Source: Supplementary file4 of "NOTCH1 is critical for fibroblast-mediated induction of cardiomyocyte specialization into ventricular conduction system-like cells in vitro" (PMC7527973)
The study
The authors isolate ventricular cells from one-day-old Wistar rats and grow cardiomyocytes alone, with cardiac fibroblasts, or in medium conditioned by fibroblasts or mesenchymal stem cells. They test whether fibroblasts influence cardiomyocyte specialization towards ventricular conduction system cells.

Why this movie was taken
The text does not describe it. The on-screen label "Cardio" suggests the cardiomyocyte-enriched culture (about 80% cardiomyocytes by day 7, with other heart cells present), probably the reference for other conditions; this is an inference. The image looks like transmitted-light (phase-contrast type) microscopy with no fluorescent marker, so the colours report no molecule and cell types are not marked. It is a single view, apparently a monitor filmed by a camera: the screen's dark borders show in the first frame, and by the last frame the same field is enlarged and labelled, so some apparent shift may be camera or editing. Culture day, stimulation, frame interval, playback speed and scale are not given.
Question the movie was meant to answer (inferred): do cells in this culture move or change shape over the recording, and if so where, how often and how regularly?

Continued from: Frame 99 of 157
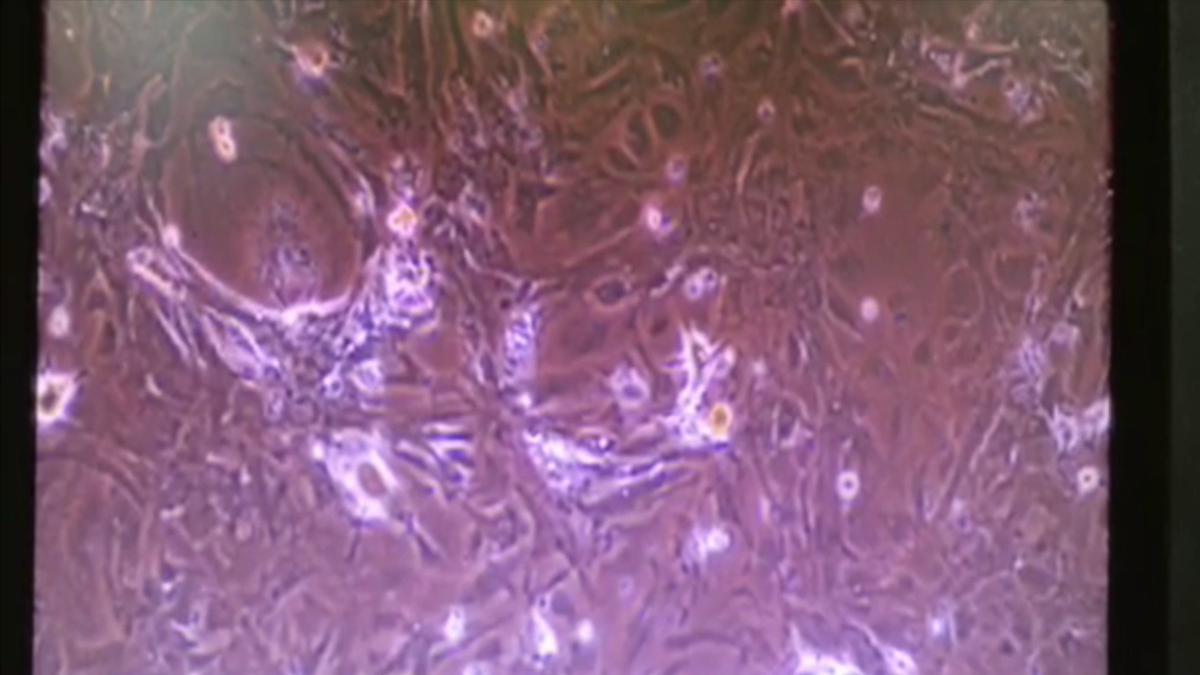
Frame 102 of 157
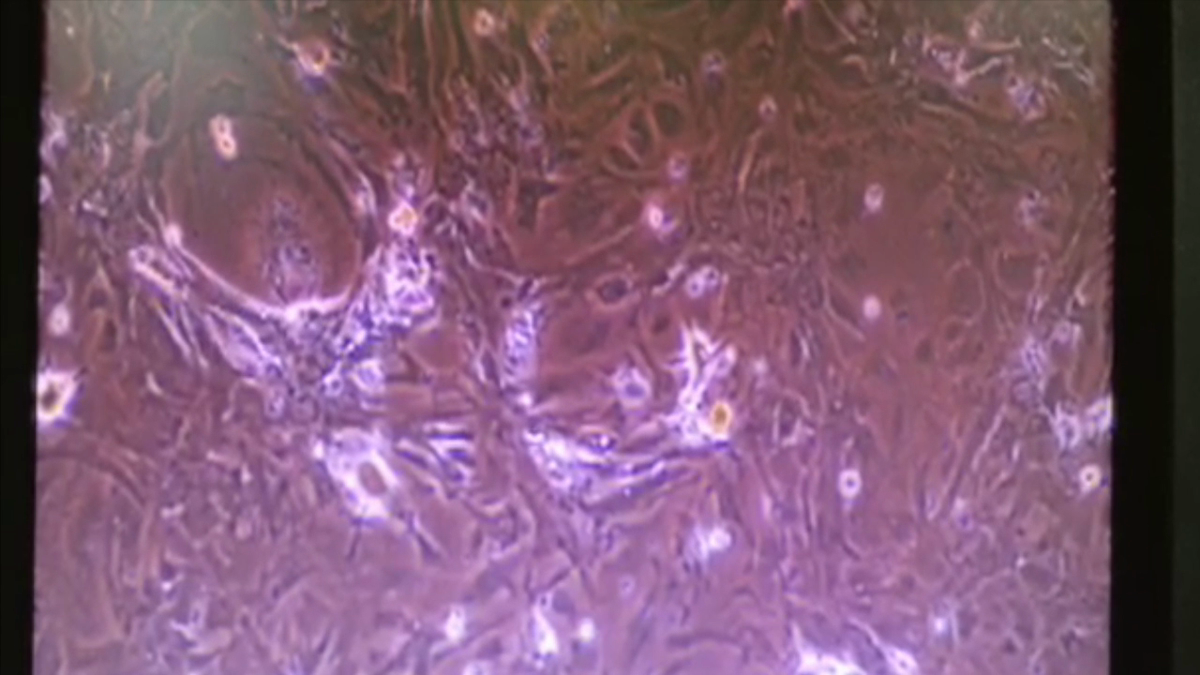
The ridge goes from relaxed to contracting: over three frames its limbs draw together by about 2.4% of their spacing. The spindle-shaped cells beneath one limb move toward the opposite limb, and the bottom of the arch rises toward the granular centre of the broad, thin cell. This is the shortening stroke of the next beat, probably as calcium released in the myocytes engages cross-bridges along the arch.

The cells near the monitor's far edge move slightly outward at the same time, which could pass for stretch caused by the ridge. The monitor's edge moves with them by the same amount, so most of that is uneven camera movement. The two differ in kind: the camera carries cells and screen edge together, whereas the contracting ridge changes the distance between its own cells.

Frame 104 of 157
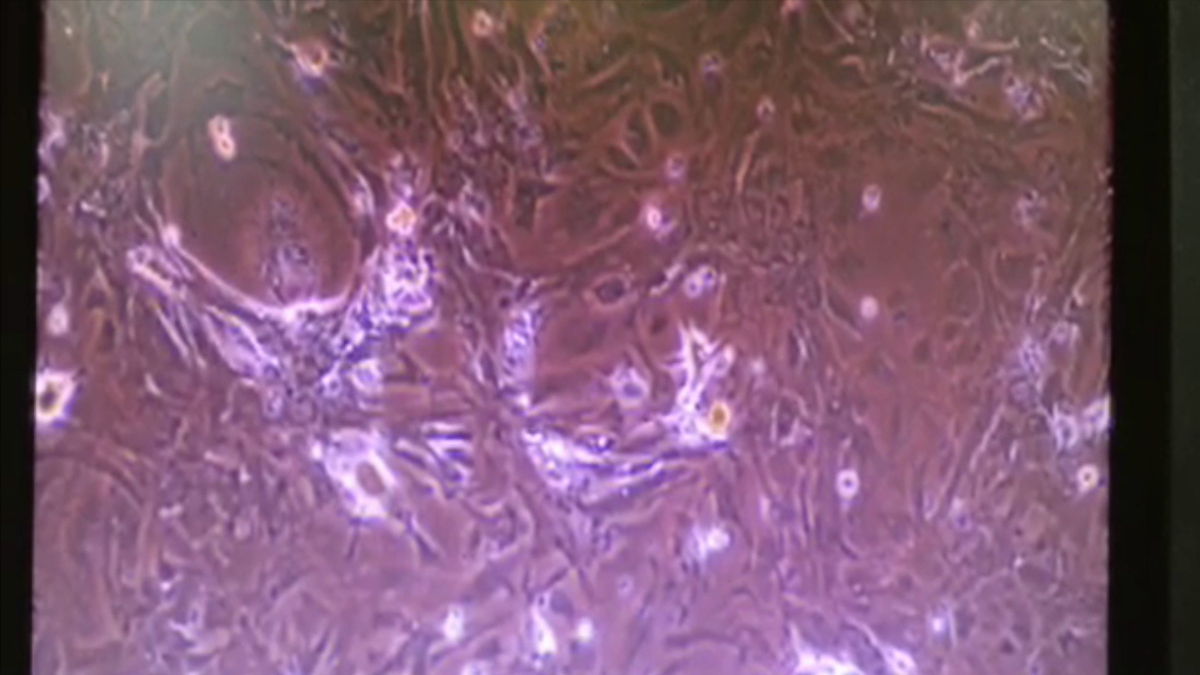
The ridge passes through its tightest point near frame 103 and starts to give way again by frame 104. Its limbs change spacing by less than 1% across these frames, because this is the turning point of the beat, where active pull and the elastic resistance of attached neighbours roughly balance before relaxation takes over. The bottom of the arch stays raised toward the granular centre of the broad, thin cell.

The cells near the monitor's far edge, which had moved outward, now move back, but the monitor's edge returns with them, so that reversal is mainly camera movement. It happens close to the turn of the beat only by coincidence: the camera's other shifts do not follow the nine-frame rhythm.

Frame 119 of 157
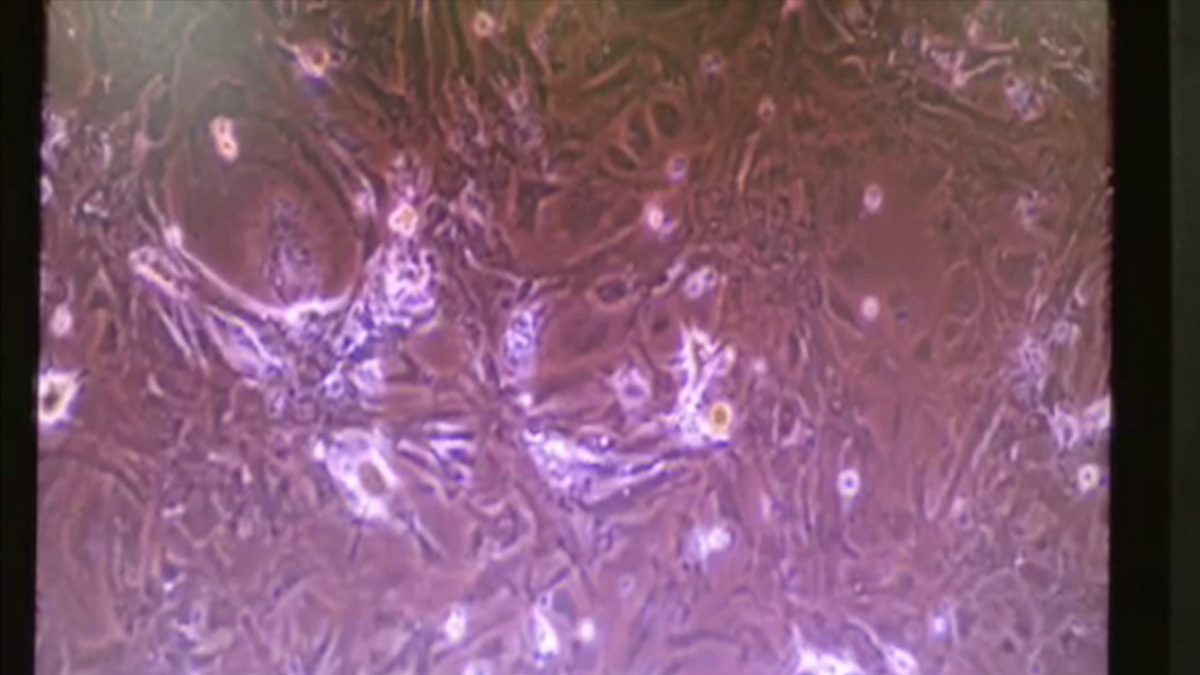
The ridge relaxes, beats once more and begins another contraction as the recording passes three quarters. Its limbs are widest near frame 107, closest near frame 112, widest again near frame 116 and drawing in at frame 119. The rounded cell at the upper end of the arch is carried along by a smaller amount, so the pull reaches the ridge's anchorage, while the granular centre of the broad, thin cell stays fixed.

The stroke grades along the strand: largest in the spindle-shaped cells, smaller toward the end of the limb and slight beyond it. That pattern suggests the limb is stretched at its anchored end while the middle of the arch gathers, as when a contracting segment pulls on a more compliant one. The cells on this side also move inward together with the monitor's edge, which is uneven camera movement and separate from the beat.

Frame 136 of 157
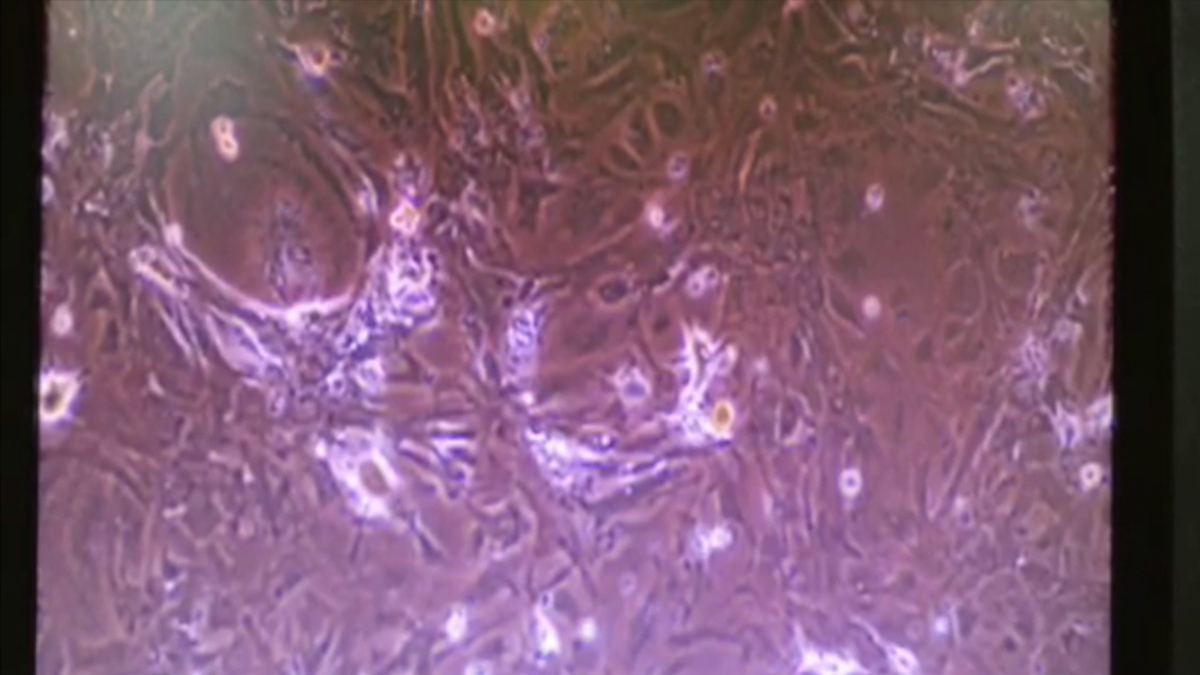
The ridge beats twice, closest near frames 120 and 130, and is relaxed again at frame 136. The spindle-shaped cells and the opposite limb keep closing and parting by about 3% of their separation, so the contraction has not weakened over fifteen beats. The second thick clump keeps step with its smaller stroke.

The large phase-bright cell below the ridge adds a contrast: it keeps its outline and dark centre and hardly moves with the beat, although it lies close to cells that do. It is probably anchored firmly to the dish or only loosely joined to the contracting strand, so little force reaches it. The sheet is therefore mechanically patchy: rhythm is shared widely, but movement is concentrated where thick strands can shorten. The slight displacement shared with the monitor's edge is camera movement.

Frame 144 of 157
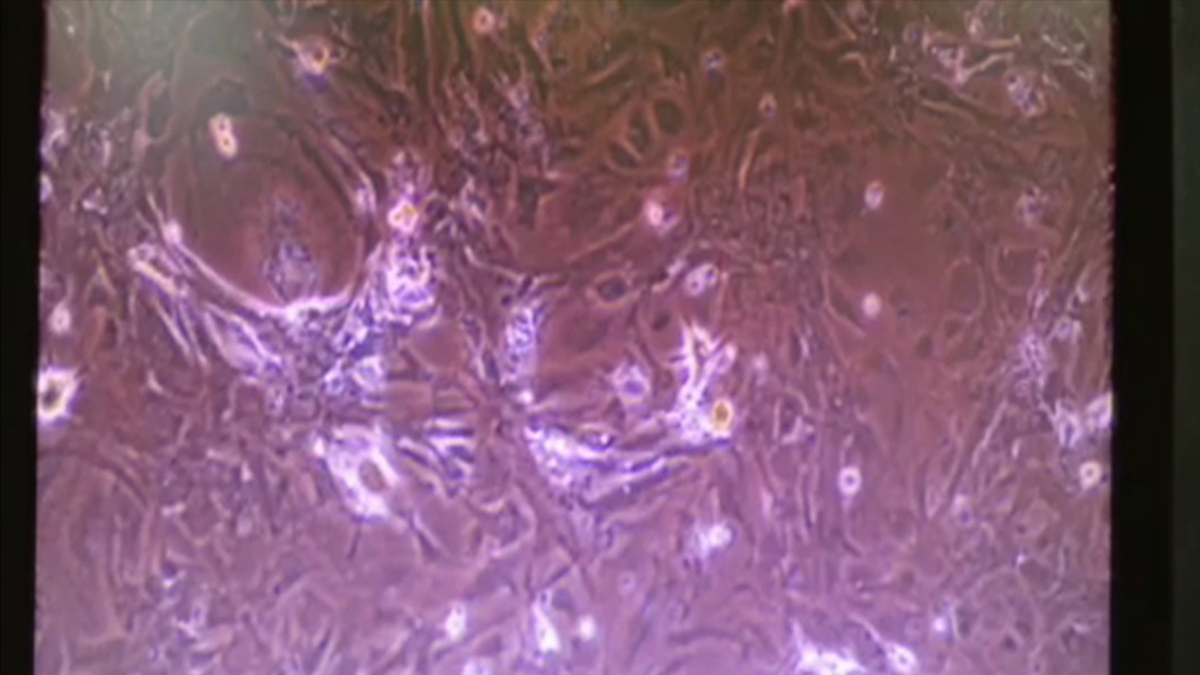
The ridge beats once more, its limbs closest near frame 138 and widest again near frame 143. The spindle-shaped cells are drawn toward the opposite limb and released, and the bottom of the arch rises toward the granular centre of the broad, thin cell and drops back.

The pair of touching round, refractile cells at the far side of the thin cell hardly takes part. Its movement in rhythm is roughly a tenth of that of the spindle-shaped cells, so the pull at the near rim is almost lost across the width of the thin cell. Adhesion of that cell to the dish probably takes up the force. The two cells also neither separate nor change outline; they may be daughters of a recent division or loosely attached, dying cells, and so short a stretch cannot decide.

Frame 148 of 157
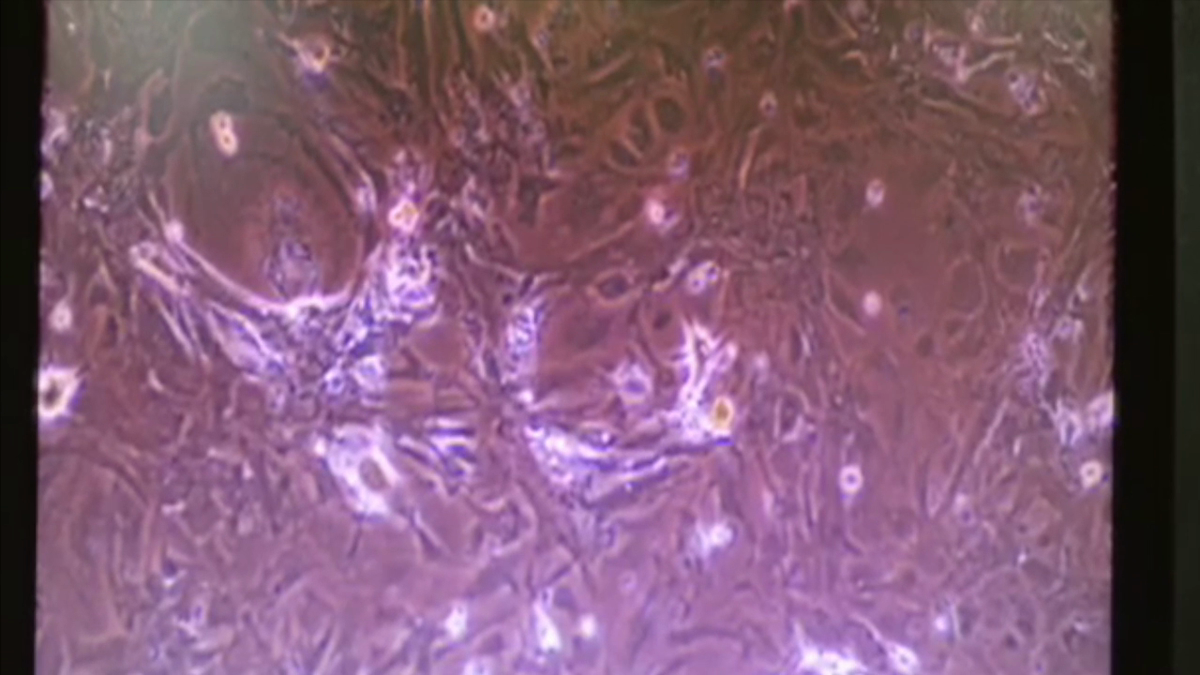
The ridge contracts again: across these four frames its limbs draw together by about 2% of their spacing, and the bottom of the arch rises toward the granular centre of the broad, thin cell. This is the shortening stroke of the seventeenth beat, arriving about nine frames after the last, so the rhythm is still kept. The rounded cell at the arch's upper end is drawn slightly along, while the touching pair across the thin cell stays almost in place.

The arch gathers and rises without losing its smooth curve, which suggests that shortening is spread along the strand and balanced by its anchored ends, with no sharp kink at a single cell. The whole layer also moves slightly together with the monitor's edges, which is camera movement.

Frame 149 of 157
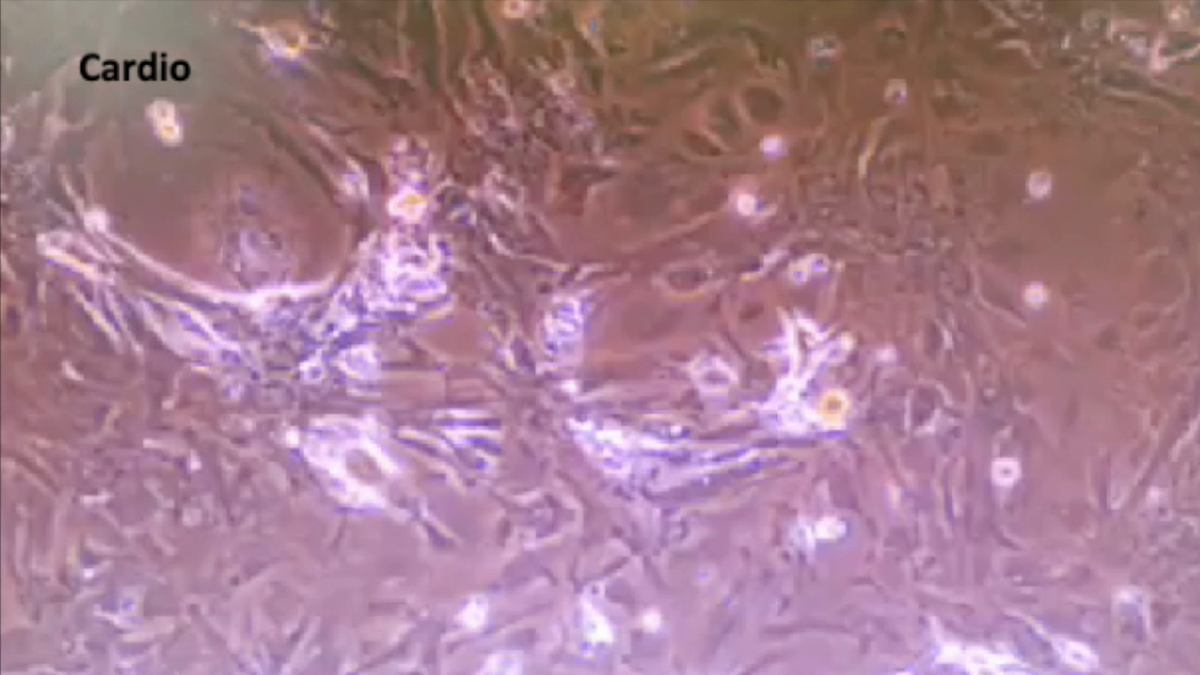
The sheet's beat can no longer be followed here, because an edit replaces the view with an enlarged, labelled one in a single frame. The myocytes appear to widen and spread apart, but distances between the arched ridge, the touching pair of rounded cells, the second thick clump and scattered single cells all grow by about a third across the view, while their vertical spacing hardly changes. Contraction in this layer moved the ridge's cells by only a few per cent and left some neighbours still; real spreading would vary with each cell's adhesions. Neither would stretch rounded cells and strands by the same factor at once.

The neighbour relations survive, so this is the same living layer. Any time skipped at the cut is unknown, so it cannot be counted as part of the rhythm, and the change of shape hides which phase of the beat the ridge is in.

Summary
Newborn rat ventricular cells form an attached, nearly continuous sheet, and it beats. From frame 1 to frame 148 the arched ridge goes through about seventeen regular cycles, one every 8.8 frames. In each, the spindle-shaped cells under one limb and the opposite limb move toward each other by about 3% of their separation, and the bottom of the arch rises toward the granular centre of the broad, thin cell, then all return. The granular centre and some rounded cells stay still, so this is not camera movement, which carries cells and the monitor's edge together. The second clump, cells beyond it and a cluster near the far edge move in the same rhythm with smaller strokes, within about one frame of the ridge.

The drawing-in is probably contraction: in myocytes, calcium entry and release drive actin-myosin shortening, reuptake permits recoil, and gap junctions recruit neighbours. None of these is reported here. At frame 149 an edit stretches the view by about a third sideways, and frames 149 to 157 are a single still picture. No crawling, division or rounding up was seen.

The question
The movie answers this. Cells move locally and repeatedly, most strongly along the arched ridge, less in the second clump and near the far edge, and hardly at all at the granular centre, the large phase-bright cell and some rounded cells. The ridge's limbs are closest near frames 7, 16, 25, 33, 42, 50, 60, 68, 77, 86, 95, 103, 112, 120, 130 and 138, and it is drawing in again by frame 148. Gaps of 8 to 10 frames, with no pause or fading, make the rhythm regular; the scatter is about what uneven frame spacing in the file could produce. The true rate is unknown because the frame interval is not given. At 25 to 30 frames per second in real time it would be about three beats per second, above the 129 per minute reported in another neonatal rat culture [PMC3440323]. The study's two companion movies, over their first 150 frames, also move rhythmically, about once every 8 and 16 frames, so rhythm is not peculiar to this field. The movie does not show which cells generate force, where beats start, or whether the drawing-in is certainly the shortening phase.

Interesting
1. The arched ridge moves one rim of a very broad, thin cell while that cell's granular centre stays still. The ridge may be a contracting strand anchored at its ends, with the thin cell compressed passively; the reverse, pull from cells outside the arch, is an alternative. Confidence is high for the movement, moderate for the mechanism. Blebbistatin, laser cutting of one limb and traction-force measurement would test it.

2. The broad cell seems far more spread than its neighbours. It may be a fibroblast, a flattened myocyte or a polyploid cell, or even several thin cells with unseen borders. Its still centre fits a firmly attached, passive cell but does not prove it. Confidence is low. Troponin, vimentin, membrane and DNA staining would separate these.

3. Separate clumps beat almost together, with nearly still cells between some of them. Electrical coupling through the thinner sheet could synchronise local groups of myocytes; mechanical tugging from one strong site is less likely for the far edge. Confidence is moderate. Calcium or voltage imaging at a high frame rate, with and without a gap-junction blocker, followed by troponin and connexin-43 staining, would decide and show where each beat starts.

